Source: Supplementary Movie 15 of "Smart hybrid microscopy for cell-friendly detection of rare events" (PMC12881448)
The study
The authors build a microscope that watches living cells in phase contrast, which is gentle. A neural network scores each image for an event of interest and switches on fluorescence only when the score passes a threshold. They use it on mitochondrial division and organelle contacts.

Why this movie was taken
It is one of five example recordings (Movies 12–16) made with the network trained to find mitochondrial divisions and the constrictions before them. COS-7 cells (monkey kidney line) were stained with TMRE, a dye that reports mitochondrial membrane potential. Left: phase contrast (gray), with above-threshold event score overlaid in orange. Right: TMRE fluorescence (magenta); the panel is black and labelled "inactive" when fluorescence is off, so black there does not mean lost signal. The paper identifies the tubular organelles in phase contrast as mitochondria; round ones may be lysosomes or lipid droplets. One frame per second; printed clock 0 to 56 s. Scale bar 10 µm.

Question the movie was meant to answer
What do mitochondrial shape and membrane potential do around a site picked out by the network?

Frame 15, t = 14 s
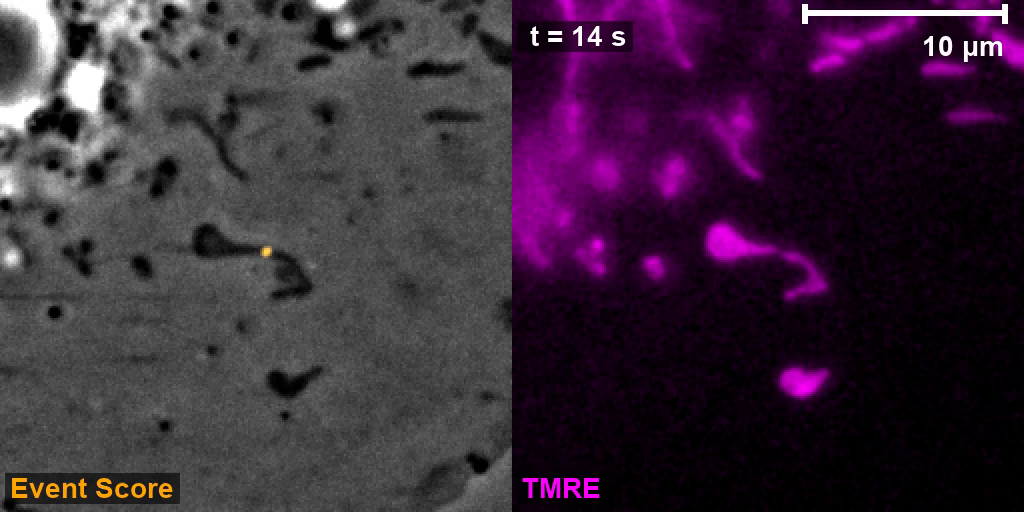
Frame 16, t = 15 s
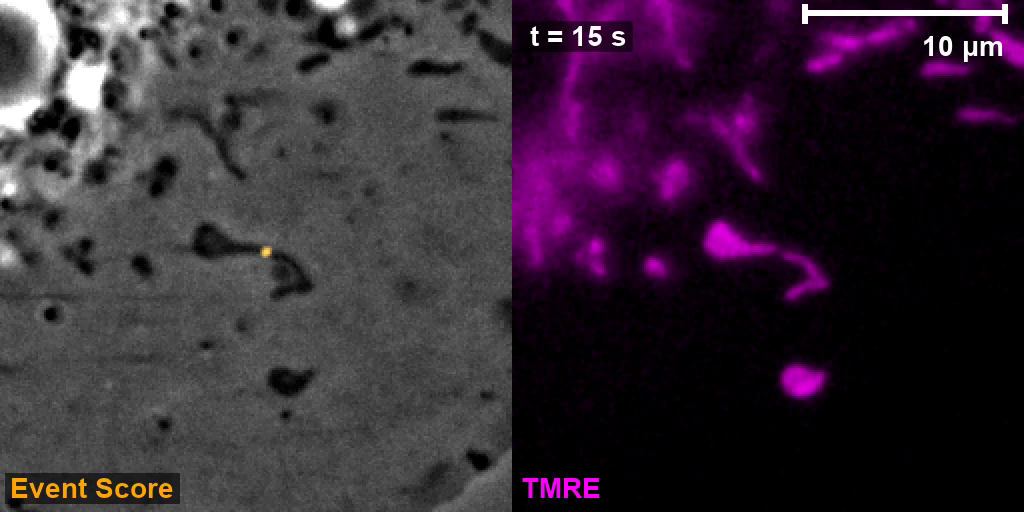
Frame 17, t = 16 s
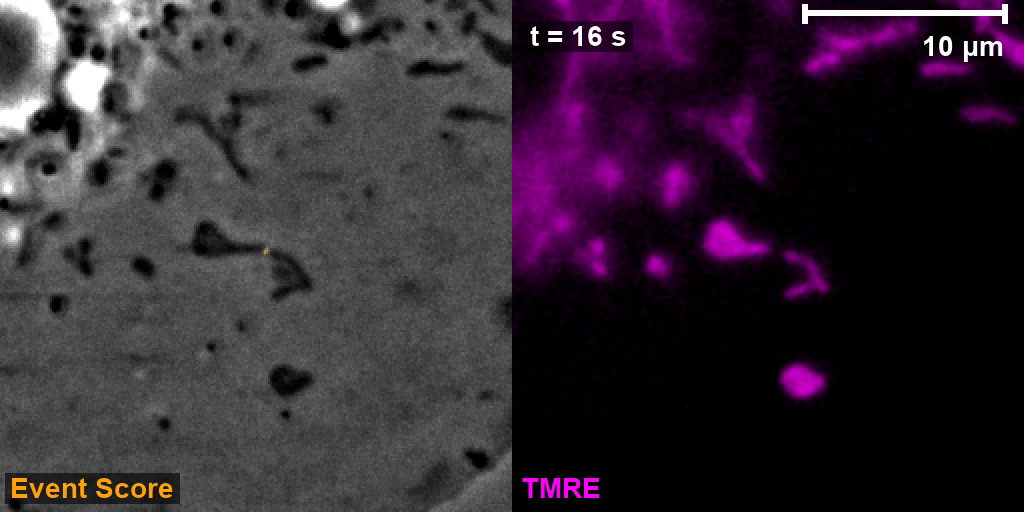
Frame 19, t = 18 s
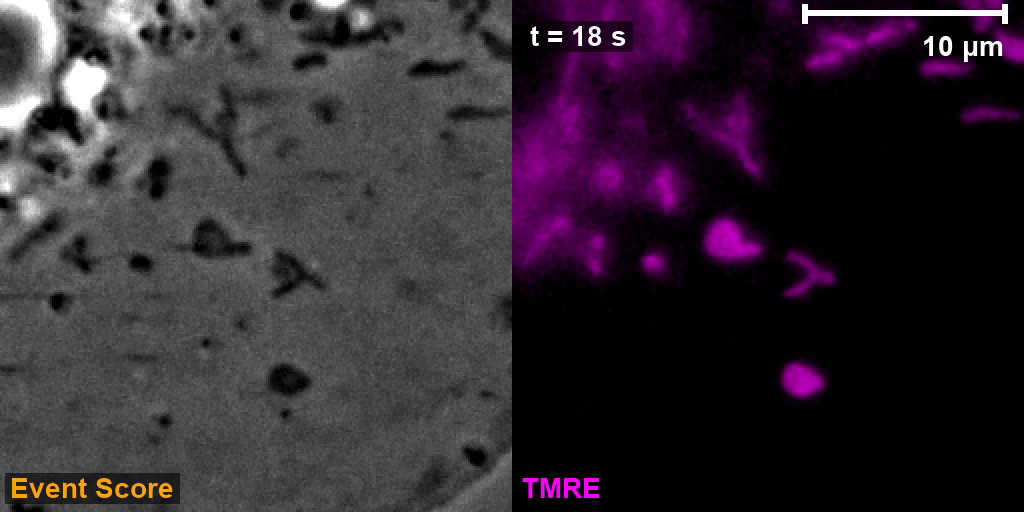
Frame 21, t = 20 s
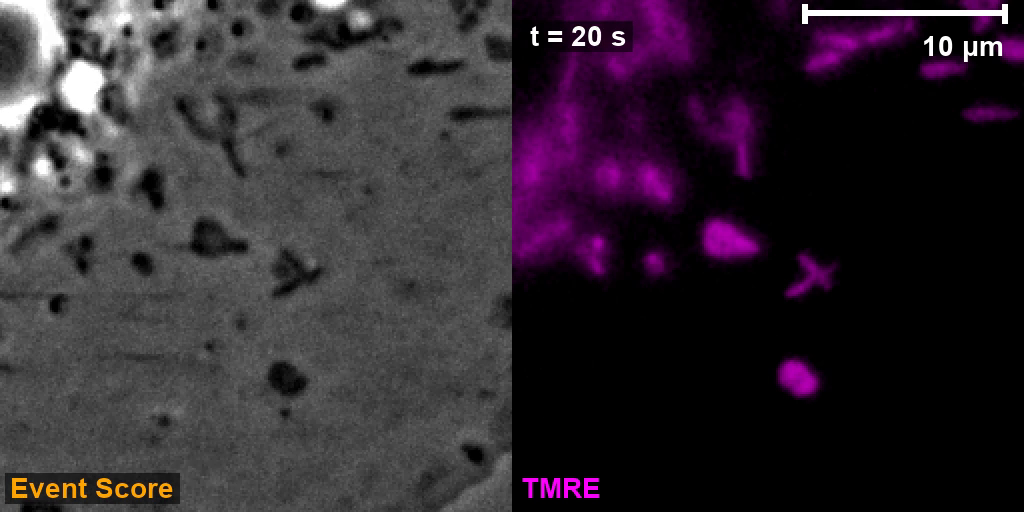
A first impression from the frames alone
Several unconnected mitochondria round up while TMRE is being imaged, and the swollen daughter gains a pale centre with a dark rim. Seen: the lower mitochondrion loses its tail by 15-16 s. The two far rods become plump by about 28-32 s. The swollen daughter rounds, and in phase its centre pales and stays pale to 56 s, while its TMRE stays filled across the middle up to 32 s. A filled matrix with a pale phase centre argues against a true open ring at that stage and for a flattened disc or a swollen, less dense matrix. Established: excitation of potential-sensing dyes can stress mitochondria. Inference: the rounding could be an early response to light, released tension, or mild matrix swelling. No collapse of potential accompanies it, so if it is stress, shape changes before voltage does. One movie with no unlit control cannot decide.

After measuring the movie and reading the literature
Some isolated mitochondria round up during fluorescence imaging
In one cell, 3 of 5 mitochondria followed that had no visible link to the dividing one or were clearly separate from it went from elongated to round during 18 seconds of fluorescence imaging, while keeping the voltage dye; whether the light caused this is untested.

What decides the cause is missing: no supplied movie shows TMRE-stained cells with mock triggers, or lit cells without TMRE. The test that could be run, repetition, went against a general light effect: 0 of 5 other movies show field-wide rounding in the light.

The shape change itself is real. In Movie 15 the TMRE light comes on at 14 s. Of six mitochondria followed, four become round and two do not. The clearest is the lower tadpole, which has no visible link to the dividing one. Its elongation is 1.9-2.4 for 15 frames, with a small dip just before light, then 1.64, 1.37 and finally about 1.07. Area and summed phase darkness hardly change, so the tail is drawn into a wider body. Two far rods become discs only around 27-32 s, in phase and in TMRE. The daughter was already swollen and its neck recoils after division, which is expected; its pale centre is real, core-to-rim darkness going from about 1.0 to about 0.65. Its TMRE centre is filled but slightly dim. That fits a cup or flattened disc; swelling is not excluded.

Two corrections to the first reading. One rod grows a tail again at about 43-45 s, after the light is off, though a dark body touching it may have pulled it. And TMRE does not stay level: the field falls to about a third. Bleaching may account for much of that (inference), so potential is retained in part, but 'shape before voltage' is not shown.

For a light effect: large elongation losses in Movie 15 run at 0.026 before, 0.156 during and 0.106 after light, and one Movie 14 tadpole, picked afterwards, is steady for 17 frames and shortens from the frame after its light-on. So 2 of 4 separate mitochondria are tightly timed to light. Against: Movie 13 also fades steeply without rounding; equally large losses occur unlit in Movies 8 and 13; neighbours stay tubular; and the trigger ties light to division.

The paper warns that fluorescence light alters potential and measures cell death. Supplementary Fig. 9c shows this event in a short crop without the rods or tadpole; I found no mention of rounding. The nearest opened result is uncoupler-driven shortening to indented spheroids (PMC5762872). What is left as new is similar rounding with the dye largely kept. I put dye-plus-light at 40%, spontaneous change at 35%. Random light times, with and without TMRE, plus mock triggers would decide.

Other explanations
1. Spontaneous shape change or tension release, coincident in time: 35%. For: large unlit losses in Movies 8 and 13; tubules in the same field extend; no repeat field-wide. Against: Movie 15's own unlit rate is low (0.026), though only 14 s long.
2. Cell-wide trigger shared with division (calcium, actin, ER): 18%. For: the lower one's rounding coincides with scission (f16-18). Against: rods round 10 s later; not field-wide in other divisions. Calcium not measured.
3. Focus, tilt or segmentation artefact as the whole explanation: 7%. For: late fading of lower rod; merges in rod tracks. Against: TMRE shows the same shapes; background stable.
4. Daughter only: neck recoil after division, about 60% for its loss of length; ordinary. It does not itself explain the paling or the three others.
5. Depolarisation first, as with uncoupler: not excluded; bleaching, dye loss and a modest potential drop cannot be separated.

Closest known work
Nearest opened: PMC5762872. CCCP makes tubular mitochondria shorten into indented spheroids in tens of seconds to minutes, without fission, with a ring look but rarely a true hole. Same: shortening, rounding, pale centre, short ones rounding quickly. Different: uncoupler, potential lost within seconds, HeLa/MEF. Left as new: similar rounding in COS-7 with the dye largely retained, during TMRE imaging, with one partial re-extension.
Abstract only, not opened: PMC4244163 (light on TMRM-stained myotubes induces reversible potential flickering; potential, not shape); PMC9146742 and PMC8533469 (TMRM plus light as oxidant source or photosensitizer); PMC8161535 (mitochondrial dyes differ in photodamage) and PMC4686977 (light changes contractility before cell shape); PMC6798875 (Miro1-dependent, calcium-induced mitochondrial shape transition).

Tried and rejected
Light-locked rounding as a general rule: rejected, 0 of 5 other movies field-wide. 'Shape before voltage': not shown, because TMRE falls too. First segmentation had wrong seeds; only its background test is used. The second lost the rods and its small-dot track jumped onto the daughter; rods redone with guided centres. In a check the fragment (before f11, and about f33-39), Y tubule, small left body (after f22) and Movie 12 loop are contaminated by merges and not used as measurements. The Movie 16 dark body showed no trend (1.1-1.7) but was not identified as a mitochondrion. Fixed-threshold TMRE shape is confounded by fading, so phase was used. Frame differences rise in the light in five TMRE movies; cause not traced, background noise in phase did not rise in Movie 15.

